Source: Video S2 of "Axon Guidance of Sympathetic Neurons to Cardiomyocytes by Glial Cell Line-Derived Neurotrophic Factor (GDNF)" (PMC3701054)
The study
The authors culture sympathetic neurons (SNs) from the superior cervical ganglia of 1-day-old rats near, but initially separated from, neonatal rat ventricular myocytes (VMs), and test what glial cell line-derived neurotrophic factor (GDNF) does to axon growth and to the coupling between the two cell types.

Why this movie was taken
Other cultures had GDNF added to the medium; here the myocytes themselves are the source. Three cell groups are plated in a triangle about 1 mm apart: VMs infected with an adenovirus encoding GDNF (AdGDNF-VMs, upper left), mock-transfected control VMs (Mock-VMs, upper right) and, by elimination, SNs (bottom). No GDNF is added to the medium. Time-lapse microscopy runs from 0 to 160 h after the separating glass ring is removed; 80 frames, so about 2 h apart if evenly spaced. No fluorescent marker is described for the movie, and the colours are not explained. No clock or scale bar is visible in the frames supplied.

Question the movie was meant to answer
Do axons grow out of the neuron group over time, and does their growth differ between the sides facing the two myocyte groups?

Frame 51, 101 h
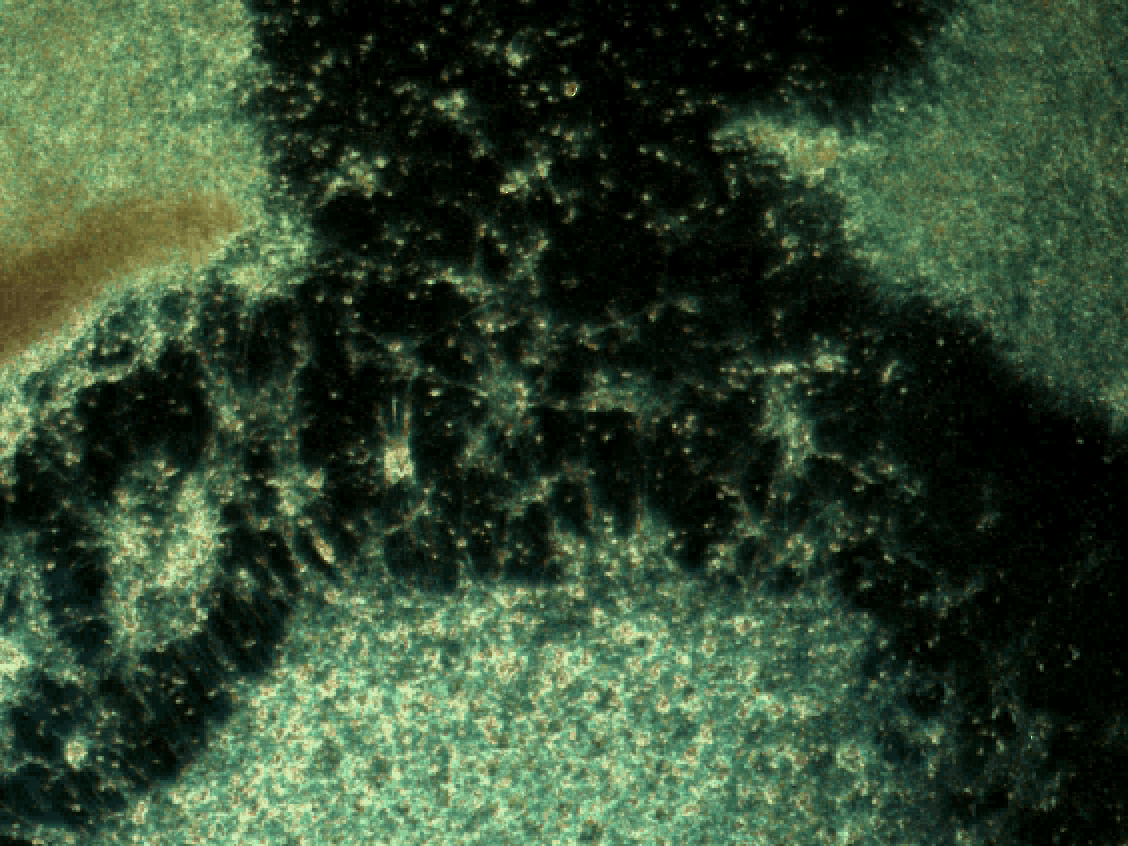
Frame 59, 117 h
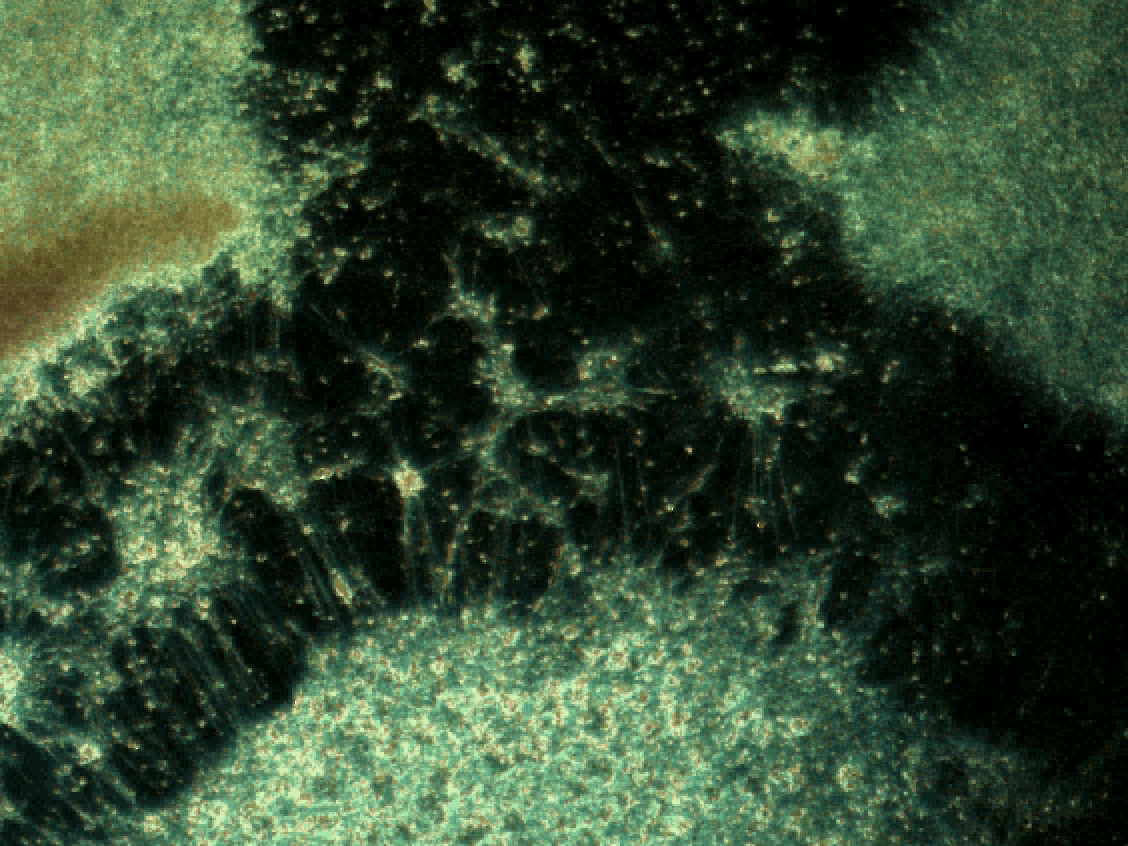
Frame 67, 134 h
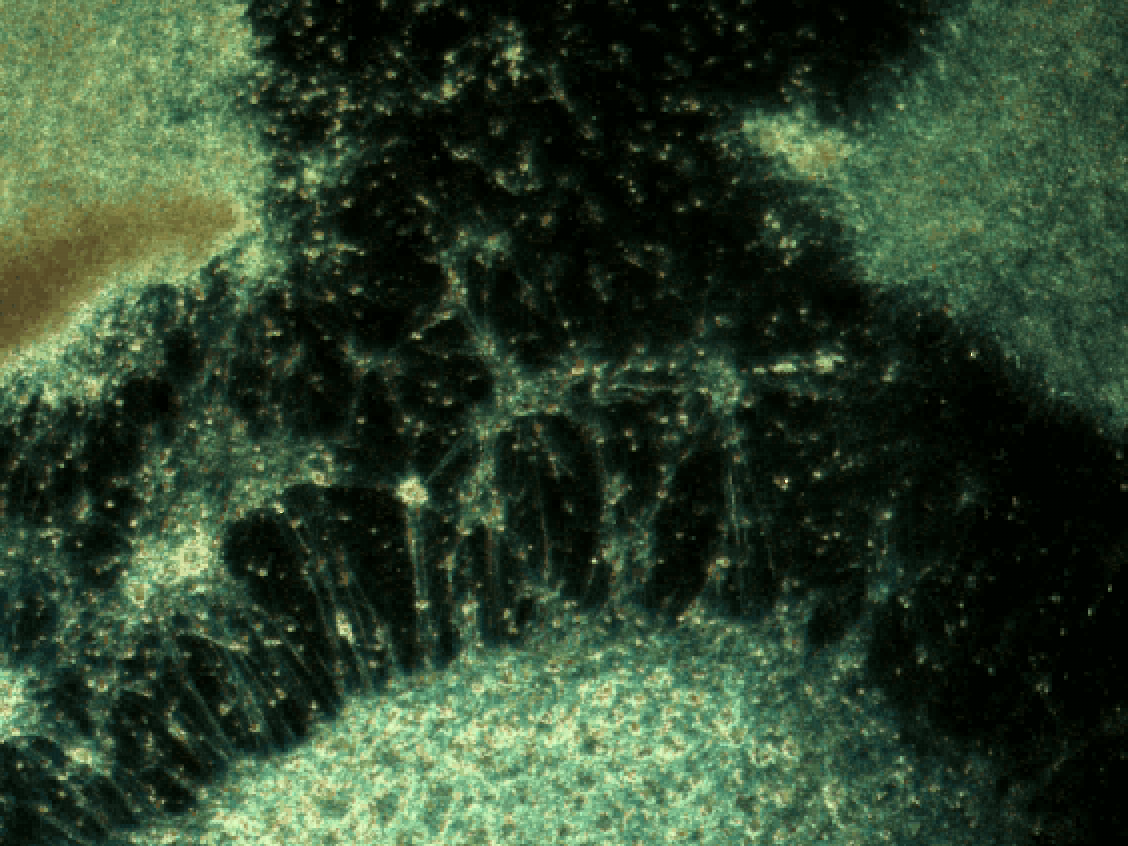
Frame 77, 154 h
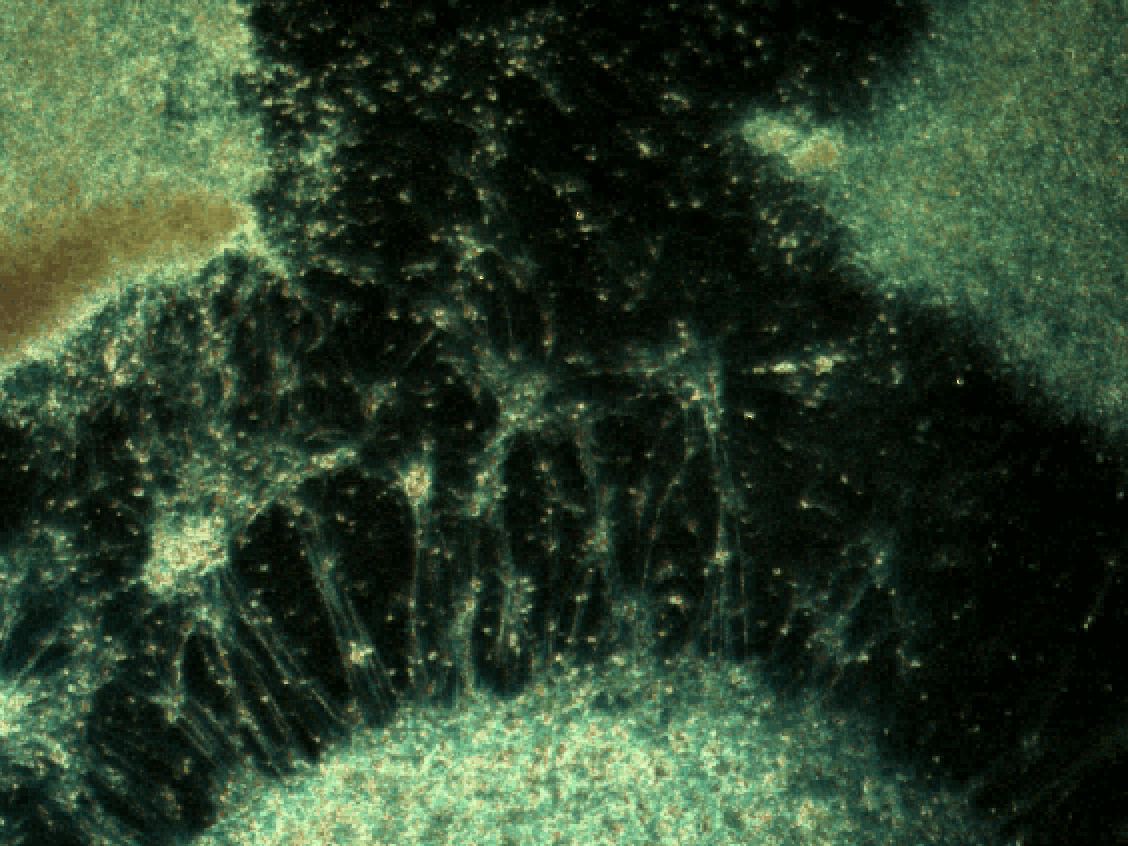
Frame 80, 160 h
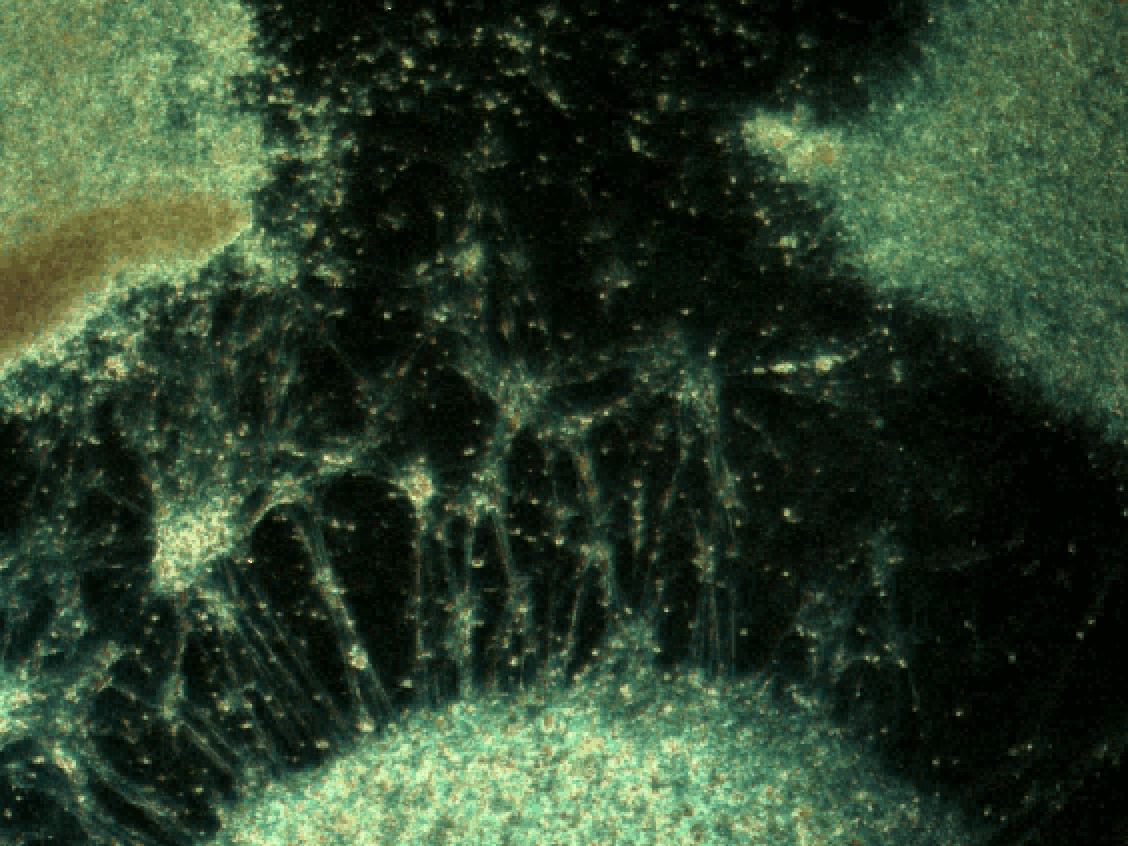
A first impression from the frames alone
A clump riding on the strands acts as a natural strain marker, and the strand lengthens on both sides of it. The frames show the clump at the mass edge around 95-99 h. It then travels back in the direction of mass retreat until 160 h, but more slowly than the mass. Its distance to the mass grows, and so does its distance to the far anchor. If it is fixed to the strand, lengthening is spread along the cable and not confined to a tip or to the mass end. In other work, mechanically towed axons lengthen by stretch along the shaft. Inference: this could be spontaneous towed growth in which the cell-body mass moves and the distal end stays put, the reverse of growth-cone-led extension.

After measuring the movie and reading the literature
Cell clump tracks stretching of a nerve strand
As a mass of cultured neurons pulled back, a small clump on one strand of fibres followed at about 70% of its speed, roughly as a mark on a stretching cord would, but a clump on a neighbouring strand stayed put, so the behaviour is shown for one strand of the two that could be followed.

In the second half of this movie the neuron mass rounds up and retreats, and fibres stretch between it and patches of cells left nearer the AdGDNF myocytes. The first reader picked a spindle-shaped clump on one strand as a natural ruler. Two tests came out against a general claim: of two trackable strand clumps only one behaves this way, and strain could not be read at several points along any strand.

What is seen: the clump is traceable in every frame from 46 to 80 on a stable stage. Between frames 48 and 80 it moves about 120 px and the mass edge about 160 px, roughly 0.36 and 0.48 mm at the approximate Fig 5B scale. The strand lengthens on both sides: mass side 33 to 74 px, patch side about 49 to 165 px.

Is it carried? Probably. Its position follows the mass edge with slope 0.71 and a 2.5 px residual, better than smooth trends in time. Its 2-hour steps follow its own part of the mass edge (r about 0.55-0.63 without near-duplicate frames) but not five other parts (-0.16 to 0.19). Uneven frame timing would have coupled it to all of them. This favours a carried object, without excluding a cell pulled toward the aggregate.

Is the stretch uniform? Not shown. The mass-side segment grows chiefly in frames 56-68, then stays at 72-76 px, so late lengthening is on the patch side. The fitted motionless point lies about 18-36 px beyond the hand-placed patch edge, overlapping only at the margin. On a neighbouring strand a clump stays within about 15 px while its mass edge retreats about 55-70 px. A round hub clump follows the mass early and then stops. Either may be held to the dish. Texture hints at a velocity gradient on the main strand, weakly, and not in the left field.

The other two movies show no matching retreat in the frames sampled. The paper speaks of axons growing toward AdGDNF-VMs; Fig 5B shows the retreat, but the passages read do not discuss it. The nearest opened paper, PMC5561127, reports axons lengthening as cell bodies move away from anchored tips. New here is one unlabelled strand in sympathetic culture.

Verdict: observation confirmed on one strand; carrying likely; uniform strain, tension and axon growth untested. On this strand, length partly reflects retreat of the neuron mass, so it should not be read as outgrowth alone.

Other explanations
1) Cells migrating along the strand toward the mass, possibly pulled by the aggregate (about 20%). For: the clump rounds up in frames 76-80, and c3 on the same strand wanders about 40 px back and forth. Against: local step coupling and shared stop. A cell pulled by the same force is not excluded.
2) Lagging part of the mass margin left behind as neighbours compact (about 8%). For: it starts at the mass/patch junction, frames 45-47. Against: it ends about 74 px away with thin fibres on both sides.
3) Pure paying-out at the mass end: fits c2, not the main clump, which moves 120 px.
4) Lengthening only beyond the clump, clump locked to the mass: fits frames 70-80, not 56-68.
5) Drift, display or duplicate-frame artefact (about 2%): registration is stable; duplicates do not explain it and coupling is local.

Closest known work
NEAREST OPENED: PMC5561127 (passages; Breau 2017), zebrafish olfactory placode: axons lengthen retrogradely as cell bodies move passively away from axon tips anchored at the brain. Same: soma side moves, distal end stays. Differs: in vivo, single labelled axons; the passages read concern cell bodies and forces, not a mark on the shaft. Left as new: one unlabelled strand in rat sympathetic culture with a clump showing lengthening on both sides.
PMC5544698 (passages): docked mitochondria and microtubules advance in bulk in growing neurites. Same: material marks on a lengthening shaft. Differs: growth-cone-led, single axons.
PMC3222678 (passages): neurons cluster as straight neurite bundles form; tension inferred and modelled. Differs: no strain marker on a lengthening bundle.
PMC4584967 (passages): review; docked mitochondria as strain markers.
PMC3544851 (passages): bundles and migrating neurons in DRG-muscle co-culture; no strand lengthening in the passages read.
Titles/openings only: PMC4547500, PMC7780124 (axon stretch growth); PMC5478281 (axon tension and zippering).
PMC3021655 and PMC6729931 could not be opened.

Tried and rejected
Phase correlation on the left edge and lower-right corner often failed to lock; only the debris region was used for drift. Axial texture correlation in the left strand field gave mostly -2 to 1 px with no clear gradient, probably dominated by fixed debris. c3 was too diffuse for a second mark. The clump does not elongate with the strand (about 30-40 px down to 24-28 px), so its shape gives no strain reading. A smooth shared slowdown was tested as a null and fits worse. Near-duplicate frames were tested and do not remove the coupling.

